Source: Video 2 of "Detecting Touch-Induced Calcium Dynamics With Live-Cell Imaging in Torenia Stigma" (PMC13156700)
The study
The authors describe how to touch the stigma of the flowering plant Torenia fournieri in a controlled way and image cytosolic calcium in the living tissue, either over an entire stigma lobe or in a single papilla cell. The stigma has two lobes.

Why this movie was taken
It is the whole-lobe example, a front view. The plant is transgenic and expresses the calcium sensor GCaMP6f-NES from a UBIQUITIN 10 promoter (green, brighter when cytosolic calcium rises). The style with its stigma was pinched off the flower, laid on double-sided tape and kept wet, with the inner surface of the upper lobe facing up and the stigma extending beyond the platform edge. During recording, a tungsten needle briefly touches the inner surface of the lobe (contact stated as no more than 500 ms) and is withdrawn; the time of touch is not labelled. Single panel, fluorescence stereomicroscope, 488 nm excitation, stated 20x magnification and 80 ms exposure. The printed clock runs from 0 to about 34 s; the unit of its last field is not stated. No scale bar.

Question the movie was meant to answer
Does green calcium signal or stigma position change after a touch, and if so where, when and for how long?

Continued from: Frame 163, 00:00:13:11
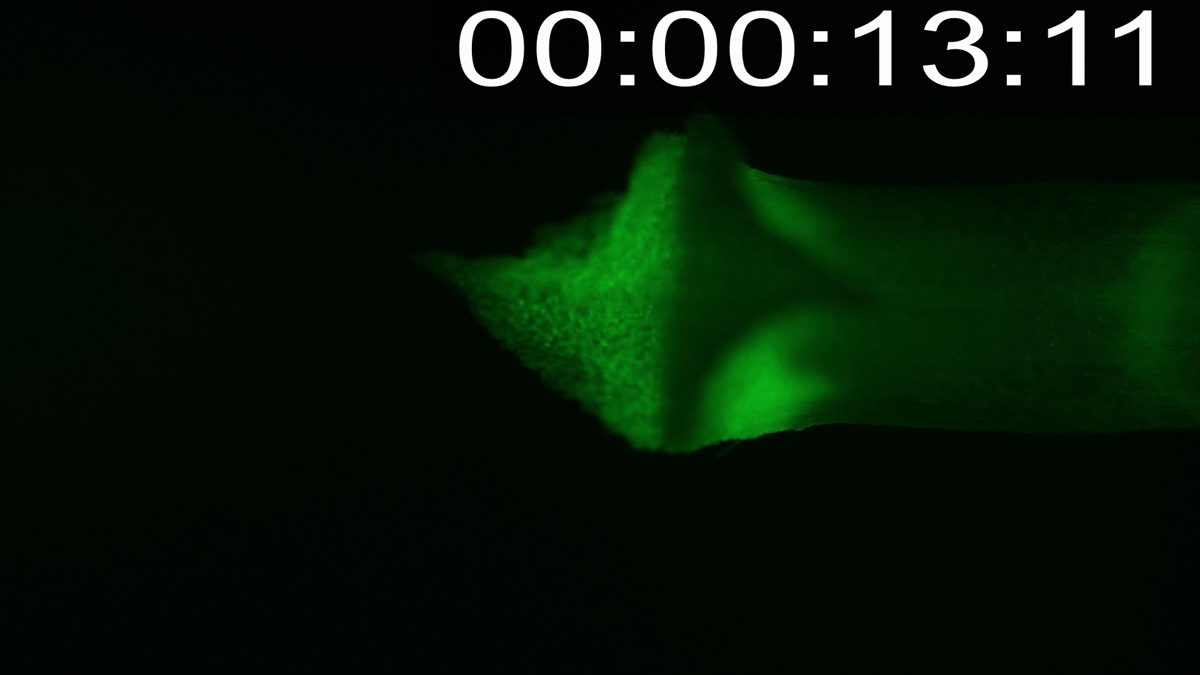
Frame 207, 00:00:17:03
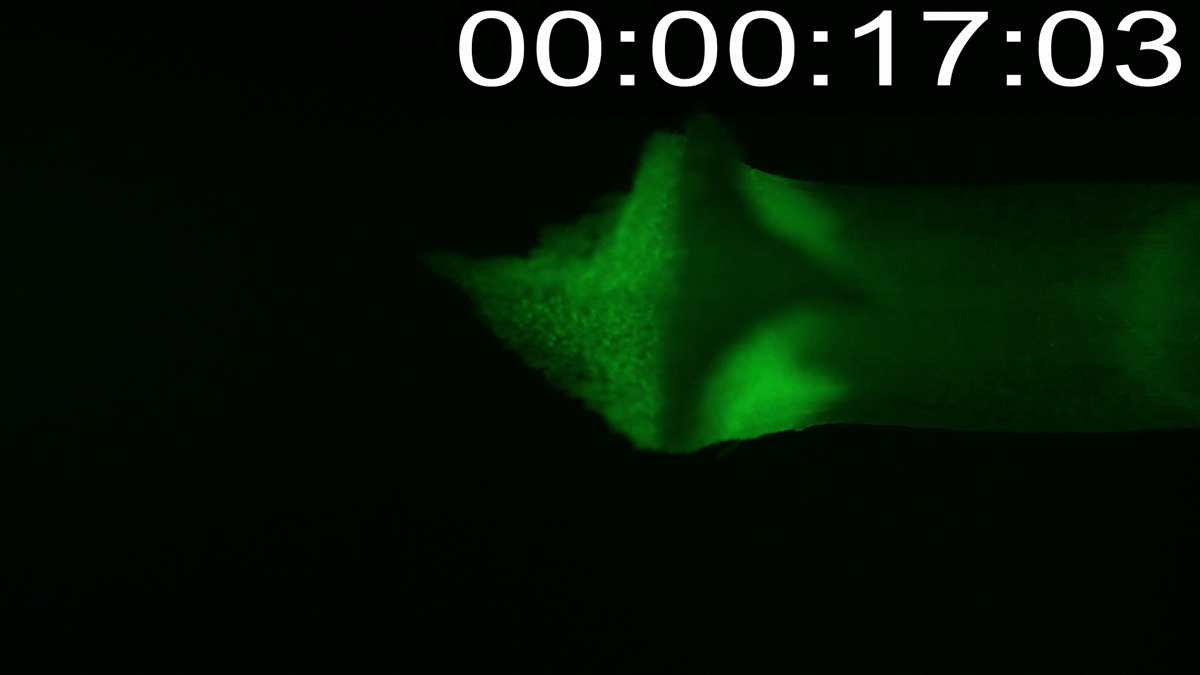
The papilla cells keep clearing cytosolic calcium while the response at the lobe base moves outward. GCaMP6f fades gradually over the face, most noticeably toward the tip, yet stays well above rest about eleven seconds after onset. The lobe moves much less than before, so defocus explains less of this loss, and pumps and exchangers are probably outpacing calcium entry; bleaching may add a little, but the steady style argues against much.

On the needle's side the part of the base that responded first has reached its peak and just begun to fall, while the tissue nearer the style is still rising and the edge moves on. Cells recruited later therefore peak later, as a travelling signal would produce. The opposite shoulder, whose rise has been slower from the start, keeps gaining. The band between face and base has brightened only modestly, about when the face did, and scattered light could account for much of that, so no strong continuous path is visible; calcium entry under lasting bending stress remains possible. Most of the style is unchanged.

The tip and papilla-lined surface draw back only marginally, so bending has nearly stalled with the lobe still open.

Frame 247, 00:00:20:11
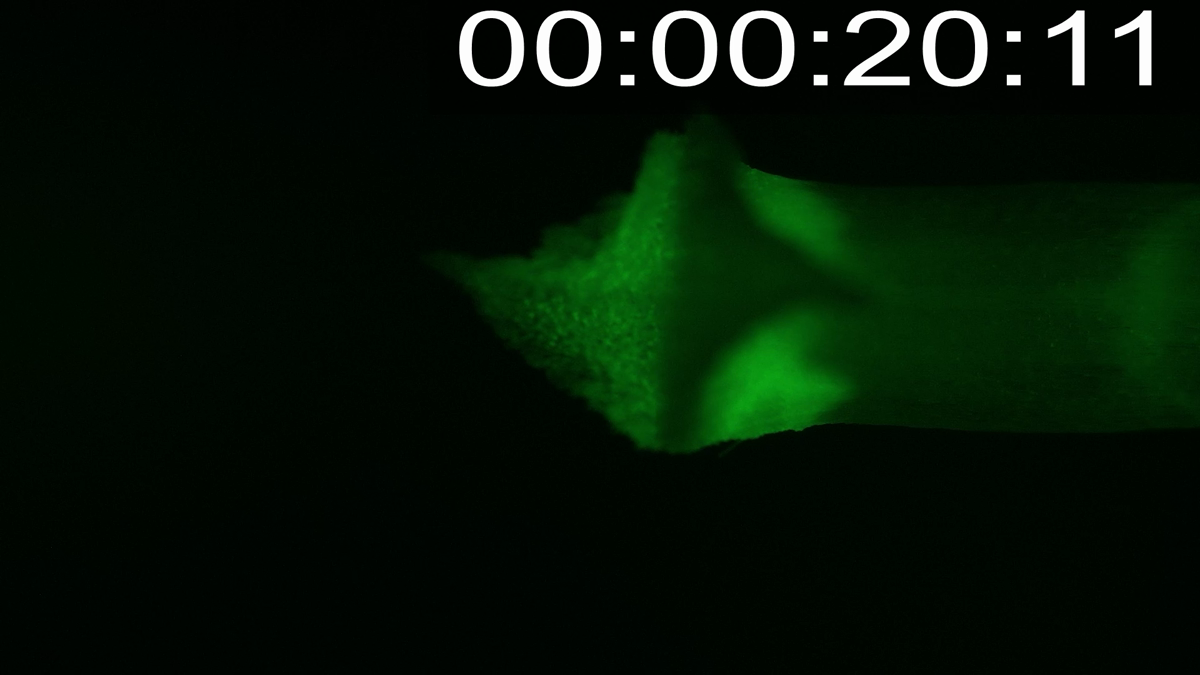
The papilla cells continue to clear cytosolic calcium, and the basal tissue is passing its peak from the inside outward. GCaMP6f fades gradually across the whole face, yet about fourteen seconds after onset it remains above rest. Scattered bright points stand out as their surroundings dim, so individual papillae probably recover at different rates, although differences in sensor level or focus could look similar. The lobe hardly moves, which makes defocus a poor explanation for the overall loss; falling calcium is more likely, with some bleaching possible.

On the needle's side the core of the basal patch loses about a fifth of its rise, while tissue nearer the style still brightens and the edge creeps outward. The opposite shoulder reaches its peak, and its brightest part begins to shift toward the style. Onward relay therefore seems to continue as the earlier-responding cells recover, more slowly than before. Most of the style stays dim and steady.

The stalled lobe is still open, so raised calcium has persisted for several seconds without further clear bending.

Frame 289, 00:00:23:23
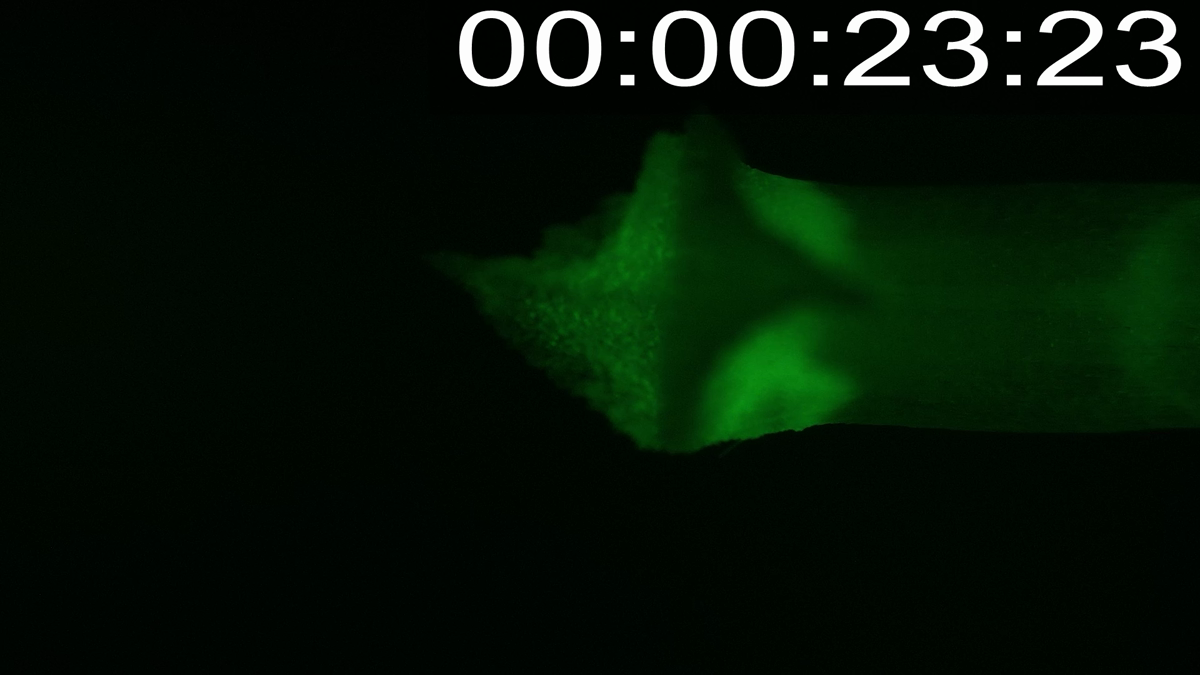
The papilla cells and the first-responding part of the lobe base now clear cytosolic calcium together, while the outer edges of the base still hold it. GCaMP6f fades further across the face, which has now lost more than half of its rise, most clearly toward the tip and free margin, leaving sparse bright points. About eighteen seconds after onset the face is still above rest. These points persist without the lobe moving, which supports uneven recovery among papillae over a focus effect, although unequal sensor levels remain possible.

The core of the basal patch on the needle's side dims by about a quarter to a third of what remained, much the same fraction as the face, so the base started its recovery later but is not recovering more slowly there. Its style-side region fades hardly at all and the edge still inches outward. In the opposite shoulder the inner part dims while the style side stays as bright, so the brightest point moves toward the style. Uniform bleaching would not make one part of a patch fade while its neighbour holds.

The lobe remains open and still, so calcium recovery is proceeding without clear bending.

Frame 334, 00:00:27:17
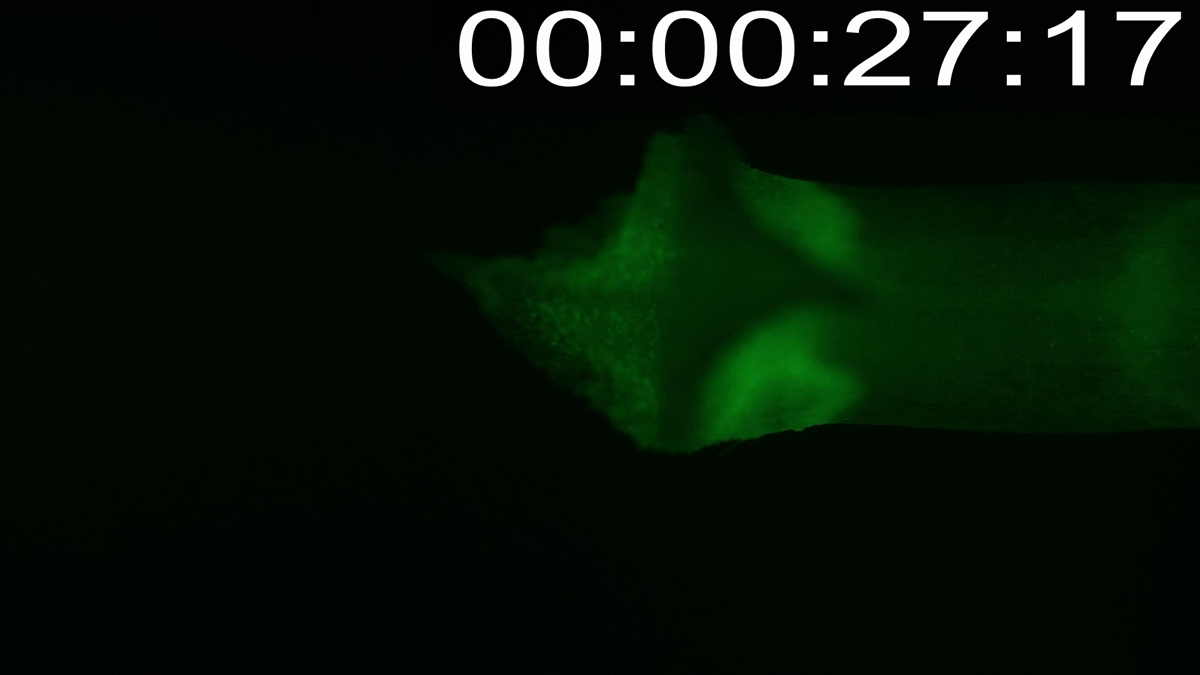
Most of the lobe is now in recovery, while the last of the basal response still moves toward the style. GCaMP6f keeps falling in the basal patch on the needle's side, most in its core, and its style-side region now dims too. In the opposite shoulder the inner part fades clearly, yet its style side loses little, and the brightest point shifts further toward the style. The papilla face fades further and its bright points become sparser, yet nearly 22 seconds after onset it is still above rest. The base peaked later and remains brighter, which fits its later peak more than a single decay shared by the whole organ.

The outer edges of both patches still creep outward slightly. A bright crest that travels as the tissue behind it dims is hard to explain by a softening boundary alone; cells at the front are probably responding late through a slow relay, with calcium or another messenger diffusing ahead. Bleaching may add to the fading, but the much steadier style argues against it being the main cause.

The lobe stays open and still, so falling calcium brings no visible closing or reopening.

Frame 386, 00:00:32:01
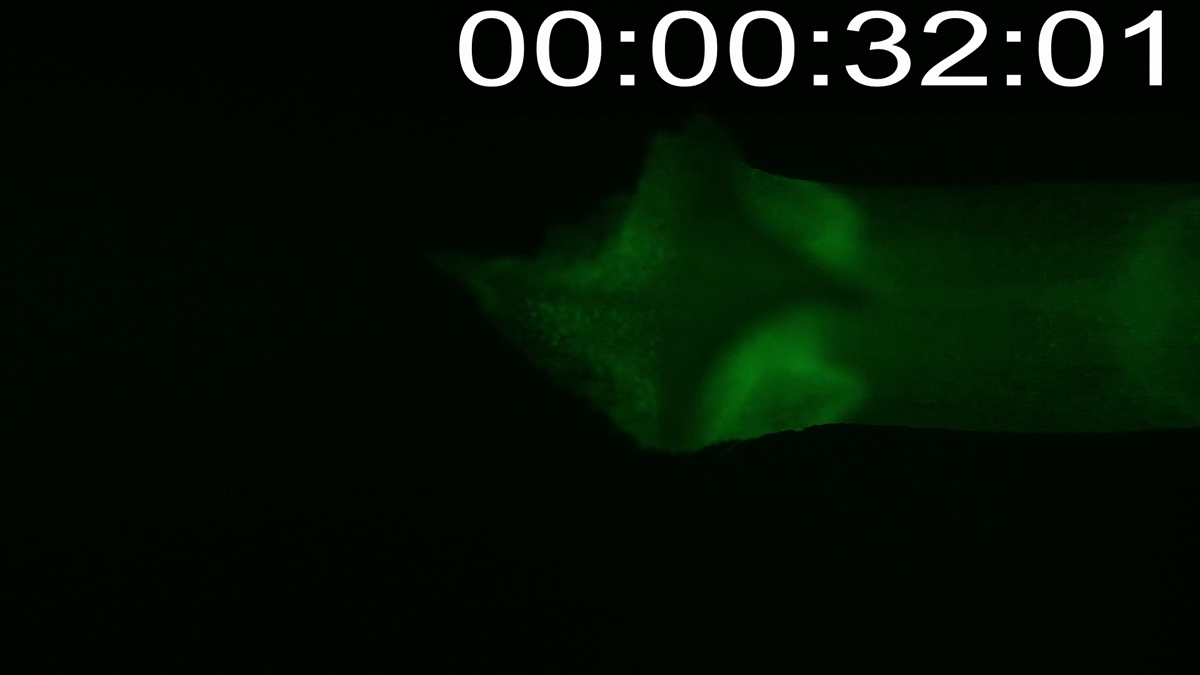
The stigma keeps recovering, and the unevenness of the basal recovery is now plain. GCaMP6f fades in the core of the patch on the needle's side, leaving a brighter border toward the lobe face and a style-side edge that inches outward, by very little in over four seconds. The opposite shoulder dims on its inner side while its style-side edge holds. The two bright rims need different explanations. The style-side edge was recruited late and is probably still elevated for that reason, which favours a weak, slowing relay over a merely softening boundary. The rim toward the face was among the first tissue to respond, and was brighter at rest, so late recruitment cannot explain it; slower calcium clearance, or more sensor, is more likely there.

The papilla face loses a little more signal and its bright points grow sparser, yet about 26 seconds after onset it has not clearly returned to rest. Its rise took a fraction of a second, so recovery is far slower than onset. Most of the style stays steady, so bleaching remains a minor explanation. The lobe is still open and motionless: this touch raised calcium for tens of seconds but has produced only the early, partial bending.

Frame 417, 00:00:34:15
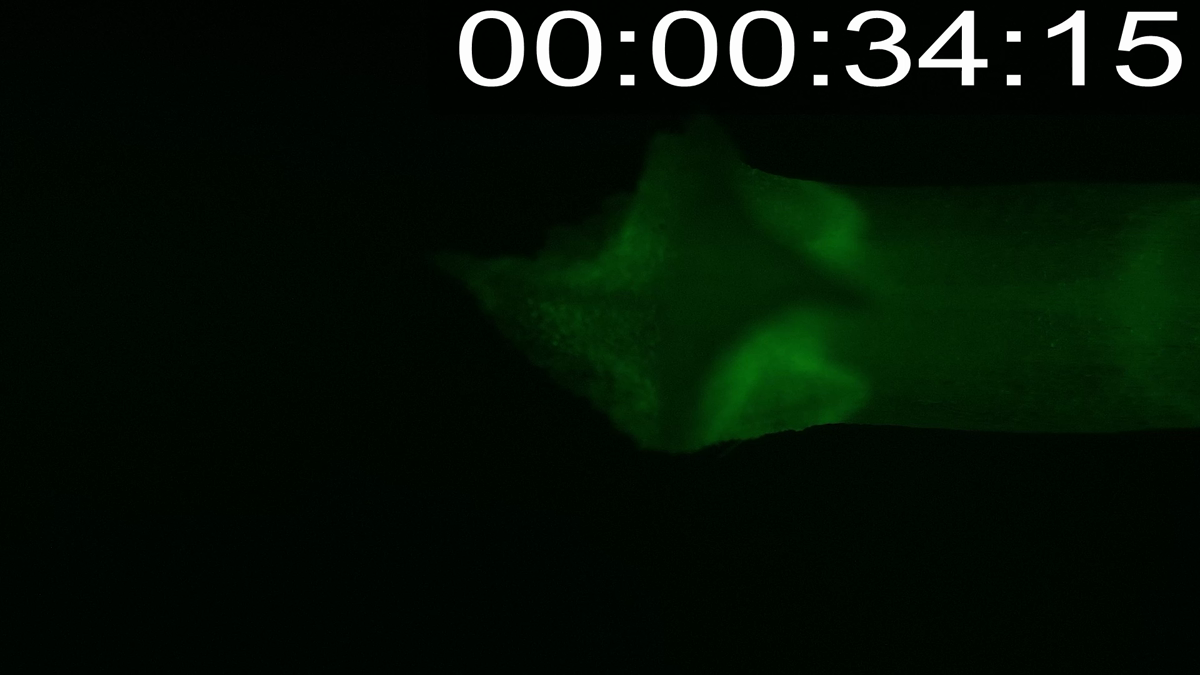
The stigma ends the recording still in slow recovery, with little new in these last two and a half seconds. GCaMP6f fades very slightly across the papilla face and in the core of the basal patch on the needle's side, whose border toward the face stays brightest, so pumps and exchangers are probably still just outpacing calcium entry. About 28 seconds after onset, most of the face keeps roughly a fifth of its rise, the part near the tip is almost back to rest, and the basal patches keep more, so the movie gives only a minimum duration for the response.

The style-side edges of the basal patches still inch outward, by a barely measurable step, and the brightest part of the shoulder away from the needle sits close to that edge. The slow spread has therefore nearly stopped near the lobe base but has not clearly ended. The style's far end has dimmed gradually, by about a seventh since the start and at a similar pace before the touch, so bleaching or a fading excision response is present but small beside the changes in the lobe.

The lobe remains open and still. This touch was followed by a fast, lasting calcium rise in face and base, but not by full closure, although a related touch-sensitive stigma, Kigelia, closes within 6 to 8 seconds [PMC5511411]. Excision or mounting may have limited movement, and the link between calcium and the early bending remains a correlation.

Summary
The stigma lobe senses touch through its papilla-lined face. At rest, GCaMP6f reports low calcium. The needle reaches the distal margin by about 5:18 to 5:20; calcium rises in the central face at 6:00, across much of it by 6:02 and to the margin on the needle's side from 6:04, probably through mechanically opened channels. The lobe base on that side joins from about 6:04 and nearly doubles in brightness by 6:08. The pushed lobe recoils on release at 6:08, while its calcium stays high for several seconds. From about 7:06 both flanks draw inward, the one away from the needle most, possibly through turgor loss. The tip overshoots its resting position, then draws back, and movement has nearly stalled by 17 s.

After its fast start, the base on the needle's side keeps rising to a peak near 14 to 17 s, and the opposite shoulder rises more slowly, to a peak near 18 to 19 s. From about 8 s both responses spread toward the style, slowing but not clearly ended at 34:15. The face fades from about 10 to 13 s as pumps and exchangers probably clear calcium, and half of its central rise is gone about 16 s after onset. The base fades from its inner part outward. At 34:15 most of the face and both basal patches remain above rest and the lobe is open. Most of the style hardly changes.

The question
Calcium signal changes clearly after touch. The face is dim at 0:00 and 4:08, rises at 6:00 to 6:08, remains high at 10:05 and is still fading at 34:15, so its response lasts at least 28 s. The base responds within about a fifth of a second of the face and peaks later, as 6:08, 13:11 and 20:11 show. Position changes too: a passive push to 6:06, recoil from 6:08, then inward reshaping of both flanks, mostly by 10:05, that persists to the end, but no full closure.

The movie answers clearly for whether and where calcium changes, and partly for duration and movement. Contact is unmarked, recovery is incomplete, and this is one touch without a control. The clock's last field runs in 24ths of a second. GCaMP6f can itself lengthen a signal's apparent decay [PMC5138832].

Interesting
1. The base has two phases: a rise during the push, then a spread toward the style over many seconds, with a bright crest moving outward in the shoulder while the tissue behind it dims. Direct compression could start the first and a slow relay carry the second. The timing is fairly certain, the causes are not. In the same study's single-papilla recording the signal builds over seconds and stays local, which fits the fast phase here needing a push on many cells. Test: touch without bending, image in depth, and block channels or cut between face and base.

2. Calcium stays raised for tens of seconds while movement stalls early. The related stigma of Kigelia closes in 6 to 8 s [PMC5511411], and in Mimosa calcium rises in the motor organ before movement [PMC9663552]. Closure here may need a stronger or repeated stimulus; excision or mounting may also limit it. The mismatch is clear, its meaning uncertain. Test: graded and repeated touches on attached and excised stigmas, with calcium chelation.

3. Recovery is uneven: scattered papillae stay bright, and the basal core fades before both its rims. Late recruitment can explain the rim toward the style but not the one toward the face, which responded early; pump activity or sensor level may differ there. Confidence is moderate for the base and low for papillae, where focus and sensor level interfere. Test: single-cell imaging with a ratiometric sensor.

